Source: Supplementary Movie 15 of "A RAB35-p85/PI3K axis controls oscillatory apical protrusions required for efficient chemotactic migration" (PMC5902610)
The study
The authors use cultured cells, mainly mouse embryonic fibroblasts (MEFs), to test what the small GTPase RAB35 does in circular dorsal ruffles (CDRs, ring-shaped actin-rich protrusions on the upper cell surface) and in migration.

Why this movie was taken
It is a genetic test of how RAB35 relates to p85, the regulatory subunit of PI3K. Control MEFs (left column, labelled HA-Rab35) and MEFs lacking both p85α and p85β (right column, labelled HA-Rab35 p85-/-) carry a doxycycline-inducible HA-tagged human RAB35. Top row: no doxycycline (-DOX); bottom row: doxycycline (+DOX), which the methods say is added 16 h before imaging and kept in the medium. Imaging is phase contrast, with no fluorescent marker. The printed clock runs from 00:00 to 00:59, read as hours:minutes; the general methods give one image every 30 s for 1 h. The scale bar is probably 50 µm, as in the matching figure.

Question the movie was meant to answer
How does inducing RAB35 affect CDR formation in cells with and without p85?

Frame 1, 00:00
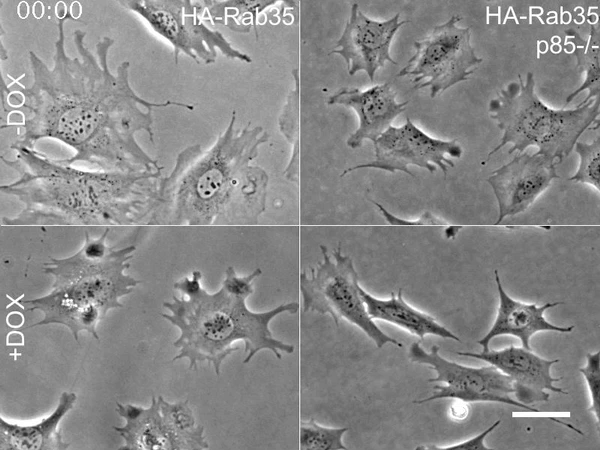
Fibroblasts build circular dorsal ruffles by polymerising branched actin beneath the upper membrane, raising a ring that typically travels inward and closes over minutes, often taking up membrane and fluid. In other work, growth-factor receptors drive this through class I PI3K: p85 stabilises the p110 catalytic subunit and brings it to receptors, and the resulting PIP3 promotes Rac activation and actin assembly. RAB35, a GTPase of the plasma membrane and endosomes, may feed into this pathway. If it acts through p85, inducing it should provoke ruffles only where p85 is present.

After 16 h of doxycycline, the induced p85-containing cells already carry compact phase-dark patches, several seated on peripheral protrusions and one near a cell body. These are thick regions, probably contracted or closing ruffles, although one still image cannot separate them from other thickened lamella. Uninduced controls are broadly spread with thin lamellae, and one shows a small curled fold that could be a ruffle. Uninduced p85-null cells have a few dark knobs at their margins, while induced p85-null cells are mostly spindly or spiky, with only occasional dark areas and no clear ring. Whether any of these structures are true CDRs depends on whether they form, constrict and disappear.

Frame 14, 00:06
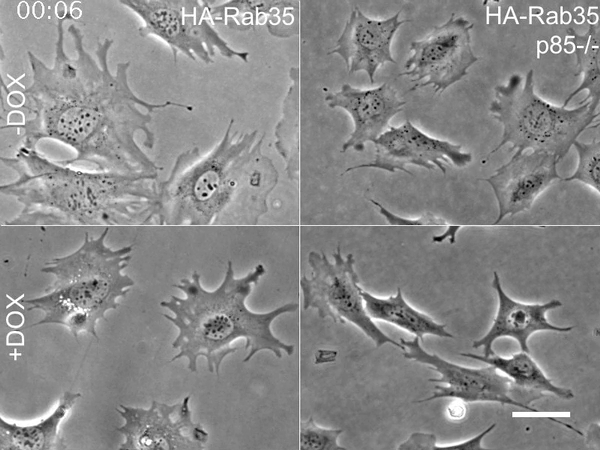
Induced p85-containing cells resolve most of their dark patches within six minutes, as expected when a ruffle closes and its actin disassembles. On the two-patch cell, thickened material compacts on the upper protrusions and largely clears by about 00:03, leaving flat lamella. The neighbour's distal patch shrinks more slowly, and its patch near the cell body persists. A lower cell loses one patch while a looser fold on its other side splits and condenses into dark spots. Another cell opens a dark-rimmed ring on its arm from 00:02 and contracts it by 00:06, the clearest evidence that these are CDRs.

CDRs are not exclusive to that condition. On a broad uninduced control lamella, the curled fold resolves into two small rings, one of which shrinks to a dense spot and vanishes by 00:02; a second ring opens at 00:03 and closes by 00:05. Another control cell thickens a patch of lamella from about 00:03. Basal signalling, probably with endogenous RAB35, therefore suffices for small closures.

Where two induced p85-null cells meet, a rounded patch condenses from about 00:03 to 00:05, then vanishes as one cell's broad margin withdraws. It could be a closing ruffle or retracting lamella piling up; if a ruffle, p85 is not absolutely required.

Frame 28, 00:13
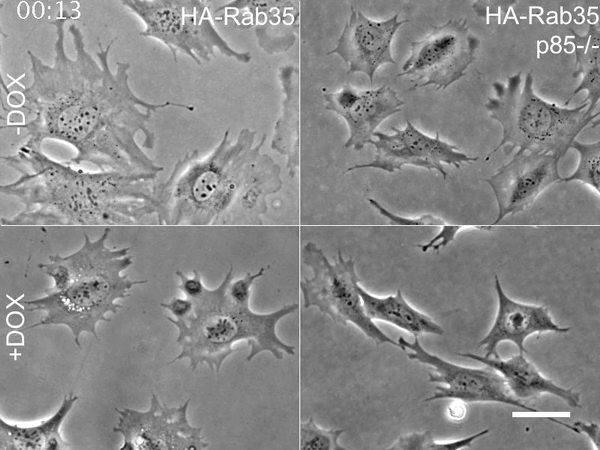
Induced p85-containing cells start a second round of ruffling, which suggests that their dorsal actin machinery resets and fires again within minutes. The patch near one cell body compacts, turns briefly phase-bright at 00:07 and is gone by about 00:09, as is the lower cell's. The neighbour that had mostly flattened then thickens an upper protrusion from 00:09. By 00:13 it carries three compact structures with dark rims, and the first cell begins a new patch. Reuse of the same protrusions suggests local sites where PI3K and Rac signalling readily reignites.

Uninduced controls keep closing smaller ruffles. On one broad lamella a ring shrinks to a spot between 00:06 and 00:07, and another opens beside it, tightens at 00:08 and vanishes by 00:10. The patch on the second control cell compacts and is gone by 00:09. Basal CDR turnover is therefore running without induction.

p85-null cells are also active. With doxycycline, one cell darkens at one end until about 00:11 and another builds a patch on an arm; both largely flatten by 00:13. Without it, one cell raises a dark patch that moves in from an arm and condenses beside its nucleus, where a ruffle is more likely than a folded edge. No rim is resolved, but such thickening weakens a strict requirement for p85.

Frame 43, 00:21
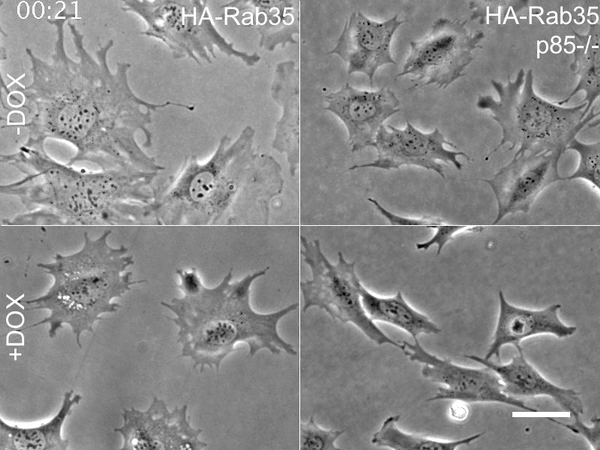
Induced p85-containing cells complete another round of ruffle closure, and each structure runs on its own timing, which points to local rather than whole-cell control of actin assembly. Of the three ring-like CDRs on one cell, one shrinks and is gone by about 00:16. Another becomes irregular and flattens by 00:20, while the third compacts into a dense spot that persists at 00:21. The neighbour condenses its patch into a dark-rimmed ring by 00:17, which turns phase-bright between 00:18 and 00:19 and flattens by 00:20, leaving dark tips. The bright stage may be membrane raised out of focus, or trapped fluid.

Uninduced controls also make rings, on a smaller scale. One lamella folds irregular ruffles into dense spots by 00:14, then turns a ragged patch at 00:17 into a smooth ring at 00:18 that shrinks to a spot by 00:19. A second lamella raises similar ruffles. This ring-to-spot sequence is a CDR closing under basal signalling.

p85-null cells still cycle. The uninduced patch beside a nucleus dissolves by about 00:18, and a neighbouring cell raises a new rounded patch inside its margin from 00:20. With doxycycline, one cell briefly darkens an arm near 00:18, and another folds its broad terminal lamella into a dark ridge from 00:17 to 00:20. The ridge looks more like marginal folding or retraction than a CDR.

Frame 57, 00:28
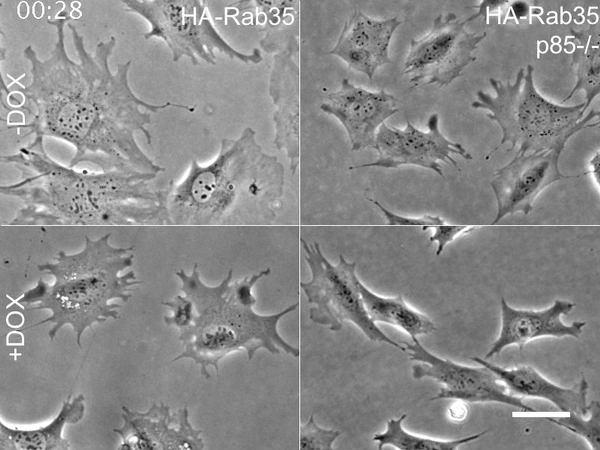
Induced p85-containing cells enter a third round of dorsal ruffling, again partly at sites used before, which supports local, self-resetting actin assembly. One cell's persistent dense spot clears by about 00:23. A patch then starts on its adjacent margin by 00:24, opens into a broad dark-rimmed ring around 00:26 and is irregular by 00:28, while its other upper protrusion thickens and condenses. The neighbouring cell builds a patch on one arm from about 00:26.

Uninduced controls close small ruffles one after another. On one lamella a ring opens at 00:24, shrinks to a dense spot by 00:25 and vanishes; a second forms nearby from 00:26 and is contracting at 00:28. A second control lamella closes two of its own. Basal signalling, probably with endogenous RAB35, therefore supports repeated CDRs; these are smaller than the broadest ones in induced cells.

A p85-null cell without doxycycline now forms the clearest ring in that genotype. Its patch opens into a dark-rimmed ring about 15 µm across at 00:22–00:23, then contracts beside the nucleus to a small dark-walled ring by 00:28. CDR organisation is therefore possible without p85α and p85β, perhaps because other regulatory subunits or Rac activators substitute. Other null cells mostly remodel edges: one raises a marginal knob, and induced cells darken arm tips, then flatten them into lobes.

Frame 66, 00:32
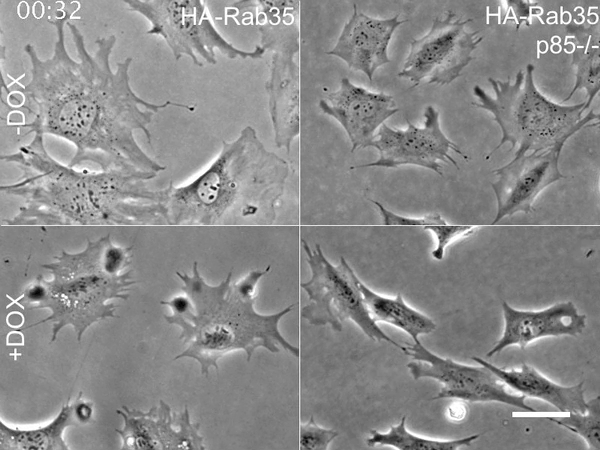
RAB35-induced cells with p85 now ruffle at several sites at once, each at a different stage. One cell starts a patch near its margin at 00:29 and expands it until about 00:31, while its opposite patch contracts into a dense spot. Its neighbour folds an irregular ring inward from 00:29 to 00:31 and leaves a compact dark spot, so this ring was closing. A third cell spreads a flat arm tip and turns it into a small ring between about 00:30 and 00:32, probably through a rapid local burst of branched actin.

Uninduced control cells complete small CDRs too. One lamella contracts its ring to a spot that vanishes by 00:30, then raises a new ragged patch from 00:31. A second folds a ruffle into a dense spot at 00:31 that reopens as a tiny ring with a phase-bright centre, as a closing macropinosome might. A third closes a ring at 00:31–00:32. All of these grow and shrink in place on lamellae. The first cell's cusped edge also snaps smooth, probably as an attachment releases under tension.

The uninduced p85-null ring shrinks to a dark spot and is gone by 00:30. An induced p85-null cell joins two lobes around a phase-bright gap: ring-like, but formed by edge spreading and without a CDR's dark, constricting rim.

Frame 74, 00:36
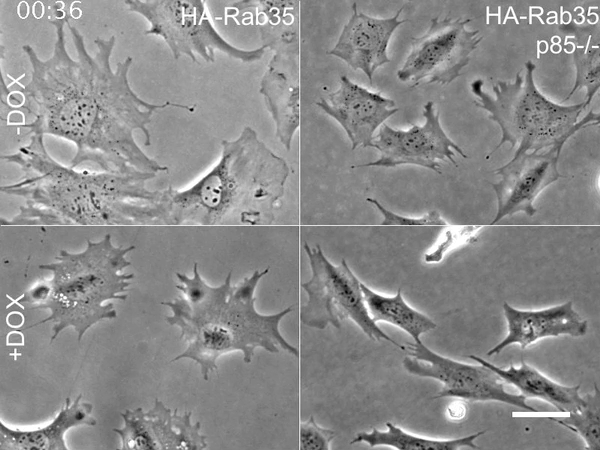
RAB35-induced cells with p85 complete a full dorsal-ruffle cycle within about four minutes, implying that actin assembly, inward closure and disassembly follow in quick succession at one site. On one cell, a faint thickening at 00:33 grows into a dark-rimmed ring by 00:35, briefly turns phase-bright, then leaves a small dense spot at 00:36. Its neighbouring dense spot disappears meanwhile. The adjacent cell shrinks its large patch to a dot and clears it by 00:36, while its opposite patch persists and brightens. The third cell's ring loosens at 00:34, re-forms by 00:35, then collapses to a spot, so the local signal probably outlasted one closure attempt.

Uninduced controls continue basal cycling. One lamella shrinks its ruffle to a spot by 00:34 and raises two more from 00:35, and a second lamella folds one near its edge. Where the earlier ruffle on that second cell closed, a phase-bright vesicle fills out by 00:34 and moves toward the nucleus from about 00:35. This is what a macropinosome formed by CDR closure would do, although no fluid tracer confirms it.

The induced p85-null cell fills its phase-bright gap nearly to a point, supporting lamellar spreading rather than a CDR. Uninduced p85-null cells thicken and thin their margins without rings in this interval.

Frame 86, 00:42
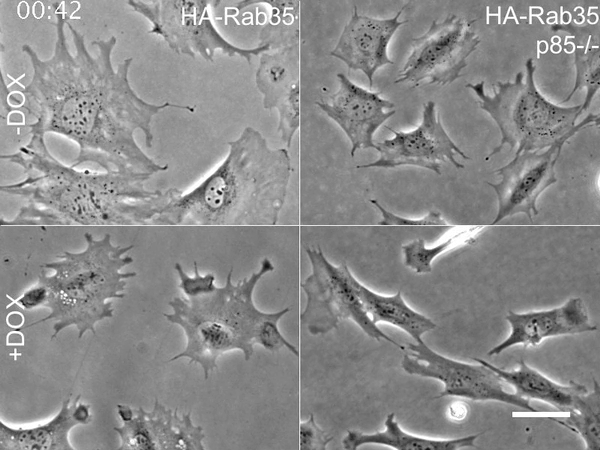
RAB35-induced cells with p85 fire a near-synchronous new round of dorsal ruffling, in four cells by 00:42, mostly where earlier ruffles closed. One cell finishes the closure at its margin by 00:38, then raises a dark patch there by 00:40 and expands it. Such quick reuse suggests that local PI3K–Rac signalling outlasts each actin structure, or rebuilds within minutes. Its neighbour thickens the membrane between two upper spikes from 00:38, shaping a dark-edged sheet, and opens a ring on another arm from 00:39. Its other upper patch narrows into a knob at the tip. The third cell re-forms a small ring after losing its spot, and the fourth starts one around 00:40.

An induced p85-null cell fans its narrow tip into a lamella after 00:39, so leading-edge actin assembly persists without p85. Another builds a broad, diffuse dark patch at one end by 00:42. It could be an early ruffle, but has no clear rim yet.

Uninduced controls go on closing small ruffles: one lamella folds one by 00:39 and another by 00:41, a neighbouring cell shrinks a ring to a dot by 00:38, and a further patch opens on its lamella at 00:42. These small structures come and go within a few minutes at scattered places.

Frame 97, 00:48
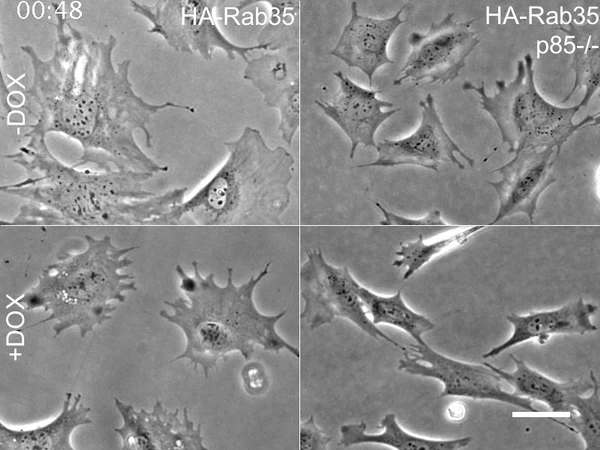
RAB35-induced cells with p85 carry the near-synchronous round through closure, each site on its own schedule, so its actin is probably assembled and cleared locally. The dark-edged sheet between two spikes is confirmed as a ruffle: it folds inward at 00:43, compacts by 00:45 and flattens by 00:46–00:47. A dense spot returns beside it by 00:48, fast enough to suggest that the membrane there stays primed for Rac activation. The same cell's other ring shrinks to a dot and clears by 00:48. The neighbour's patch rounds up, turns phase-bright at 00:46 and is a dense spot again by 00:48. The fourth cell's ring clears by about 00:45 and the third's by 00:47.

The induced p85-null cell's diffuse patch condenses near 00:44, loosens near 00:45, then condenses again at 00:47 and breaks up by 00:48, leaving a spiky end. This is among the more ruffle-like p85-null events, but with no resolved rim, edge folding and retraction also fit. An uninduced p85-null cell raises a marginal knob.

Uninduced controls close further small CDRs. One lamella contracts two ruffles by 00:45–00:46, and a second closes one by 00:43 and folds another inward from 00:47. The bright streaks across one cell are probably drifting debris; they appear in a single image, unlike ruffles, which grow and contract over several.

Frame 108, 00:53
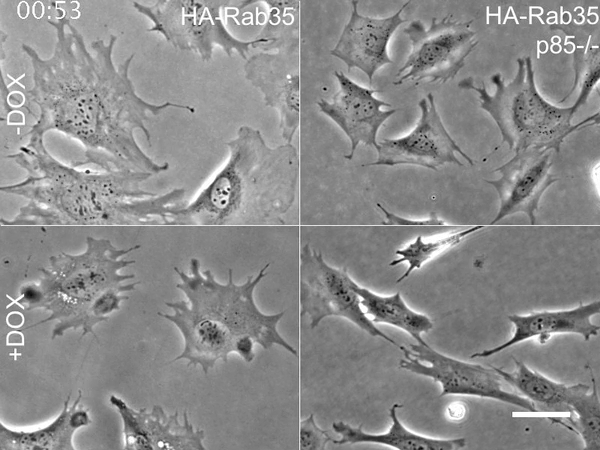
RAB35-induced cells with p85 finish one closure while opening new ruffles elsewhere on the same cells, so each cell supports several independent actin sites. The dense spot on one cell's upper arm does not simply shrink: it enlarges by 00:49, gains a bright halo at 00:50–00:51 as the membrane probably stands higher, then collapses by 00:52 to thin spikes. Meanwhile a patch appears on its opposite side around 00:50, thickens and persists. The neighbour re-condenses its marginal patch from 00:51 and opens a dark-rimmed ring near the cell body from 00:52. A third cell rounds up a ring on its arm by 00:53, and a fourth closes a ruffle at its pointed end by about 00:52.

An uninduced control closes a ring to a dense spot at 00:49. A phase-bright vesicle then fills out in the same place and moves toward the nucleus from about 00:51, so basal CDRs probably deliver fluid into cells as macropinosomes. Another control lamella closes a small ruffle by 00:50. The bright streaks vanish and reappear elsewhere, confirming debris.

p85-null cells mainly reshape their edges. Without doxycycline, a dark marginal knob spreads at 00:51 and re-condenses at its outer edge; with it, one cell lengthens and another draws an arm into a spike, and no rim forms.

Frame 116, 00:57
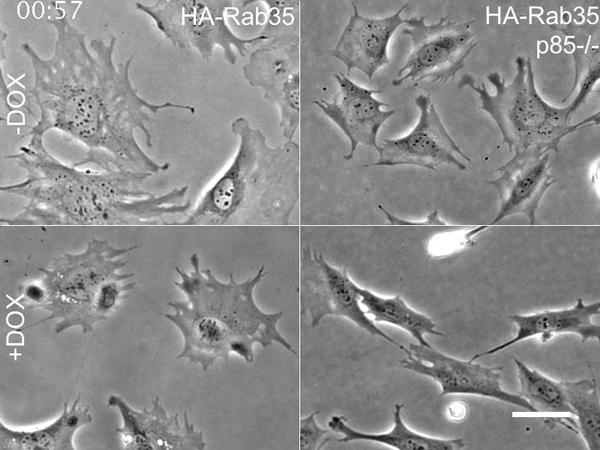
RAB35-induced cells with p85 bring ruffles through closure while the same membrane reignites. One cell rebuilds a dark structure on its upper arm by 00:55, only about three minutes after the last collapse there, and clears it by 00:57. Its opposite patch opens into a ring at 00:54, folds, opens again near 00:56, then compacts into a dense spot. Such a stalled closure suggests that actin assembly continued as the ring contracted. The neighbour's ring near the cell body is narrowing with a dark rim, and the third cell's ring shrinks to a dot.

An induced p85-null cell abruptly loses its spread end at 00:54–00:55, rounding into a phase-bright body with a trailing fibre that shrinks away. Adhesions probably failed under contractile tension; early mitotic rounding is less likely but not excluded. Other p85-null cells form brief marginal knobs or a dark arm tip, without clear rings.

Uninduced controls still ruffle: one lamella condenses a small dark patch by 00:57, and a second opens a clear ring at 00:56–00:57 that is already folding inward. Both sit on lamellae that closed ruffles earlier.

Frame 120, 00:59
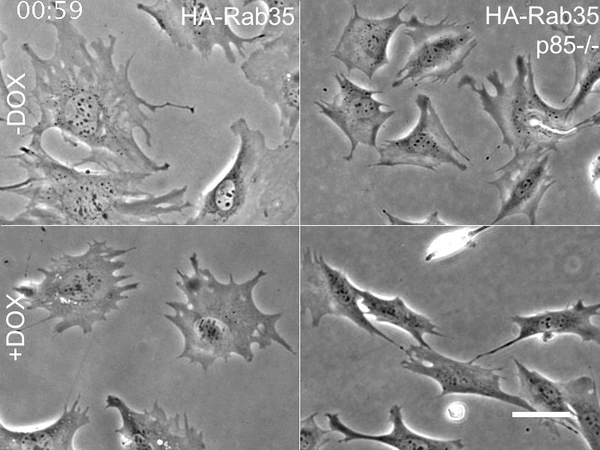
RAB35-induced cells with p85 close several ruffles almost together while one reused site reignites, ending the hour still cycling. The dark-rimmed ring near one cell body contracts by 00:58, becomes a phase-bright whorl as its raised membrane probably folds inward, and vanishes by 00:59. That cell's marginal patch follows about half a minute later, brightening as its dark core breaks up. The neighbour clears its dense spot but builds a new dark patch on its upper arm, and the third cell loses its dot. An uninduced control finishes closing its ring by 00:58, and another starts a small dark spot.

The rounded induced p85-null cell pushes out a tapered end from 00:58, which favours failed adhesion and re-extension over mitotic rounding. Another flattens its dark arm tip. An uninduced control sends a small protrusion into a gap at its edge.

Across the hour, RAB35-induced cells with p85 made large, dense, long-lived CDRs on all four visible cells, whereas uninduced controls made repeated but mostly smaller, briefer ones on their broad lamellae. Induced p85-null cells protruded and thickened without a resolved ring, which fits RAB35 needing p85 to enlarge ruffles. One uninduced p85-null cell did form a ring, so p85 does not look absolutely necessary.

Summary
Fibroblasts make CDRs by polymerising branched actin under the dorsal membrane, raising a ring that contracts and disassembles. In other work, p85–p110 PI3K makes PIP3, which promotes Rac activation and this assembly. In this movie, RAB35-induced cells with p85 already carried dark patches at 00:00 and cycled them all hour. Several cleared by 00:06, and three ring-like CDRs stood on one cell at 00:13. A fast ring-to-spot cycle took about four minutes (00:33–00:36). Four cells ruffled together by 00:42, mostly at earlier sites, and several structures closed at 00:58–00:59 as another reignited. Different timing within one cell suggests local control of actin.

Uninduced controls were not quiet: a few broad lamellae repeatedly turned small patches into rings that shrank to a spot and vanished (for example 00:03–00:05, 00:17–00:19, 00:24–00:25, 00:47–00:49). These were mostly 6–11 µm across and lasted about two to four minutes, against 11–16 µm and often five minutes or more for the main induced ones. p85-null cells extended lamellae, retracted arms and thickened margins; one, without doxycycline, opened a dark-rimmed ring at 00:22–00:23 that contracted and was gone by 00:30. Loss of p85 therefore spared edge protrusion.

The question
Inducing RAB35 in cells with p85 goes with larger, denser and longer-lived CDRs, present on all four visible cells. It does not clearly raise the number of closures in these fields, because uninduced lamellae also fire often. In p85-null cells, induction produces no clear increase: the most ruffle-like induced events (00:03–00:05, 00:16–00:20, 00:42–00:48) lack a resolved rim, and the only clear ring is in an uninduced cell. The movie answers partly. It supports RAB35 needing p85 to enlarge CDRs, but each condition is one small field, and the null cells' RAB35 expression is not shown. It cannot show that RAB35 acts directly on p85, because p110 needs p85 for stability [PMC7458397], so losing p85 could weaken PI3K signalling generally. The ring in a null cell may reflect other regulatory subunits or another route to Rac.

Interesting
1. RAB35-induced cells with p85 reuse the same sites; one upper arm carries a structure at 00:00, 00:21, 00:36, 00:48 and 00:59. A persistent signalling or endosomal-delivery zone could reprime the membrane, although arm geometry may also favour folding. I am confident of the reuse, not its cause. Imaging PIP3, active Rac and RAB35 together would test it.

2. Induced cells look smaller or spikier than uninduced controls, and induced p85-null cells look more spindly than uninduced ones, already at 00:00. RAB35 might alter adhesion or spreading partly without p85. Confidence is low, since density, clone differences or doxycycline could explain it. Measure area and elongation, with doxycycline-only and inactive-RAB35 controls.

3. In one uninduced control cell, two closed ruffles (00:31 and 00:49) each left a phase-bright vesicle that filled out within minutes and moved toward the nucleus. In other work collapsing CDRs yield macropinosomes [PMC5481797], so uptake is likely here. Induced ruffles also turn phase-bright while closing (00:18, 00:35, 00:46, 00:58), which could be uptake or merely raised membrane. Fluorescent dextran, with or without PI3K inhibition, would test whether larger CDRs take up more fluid.

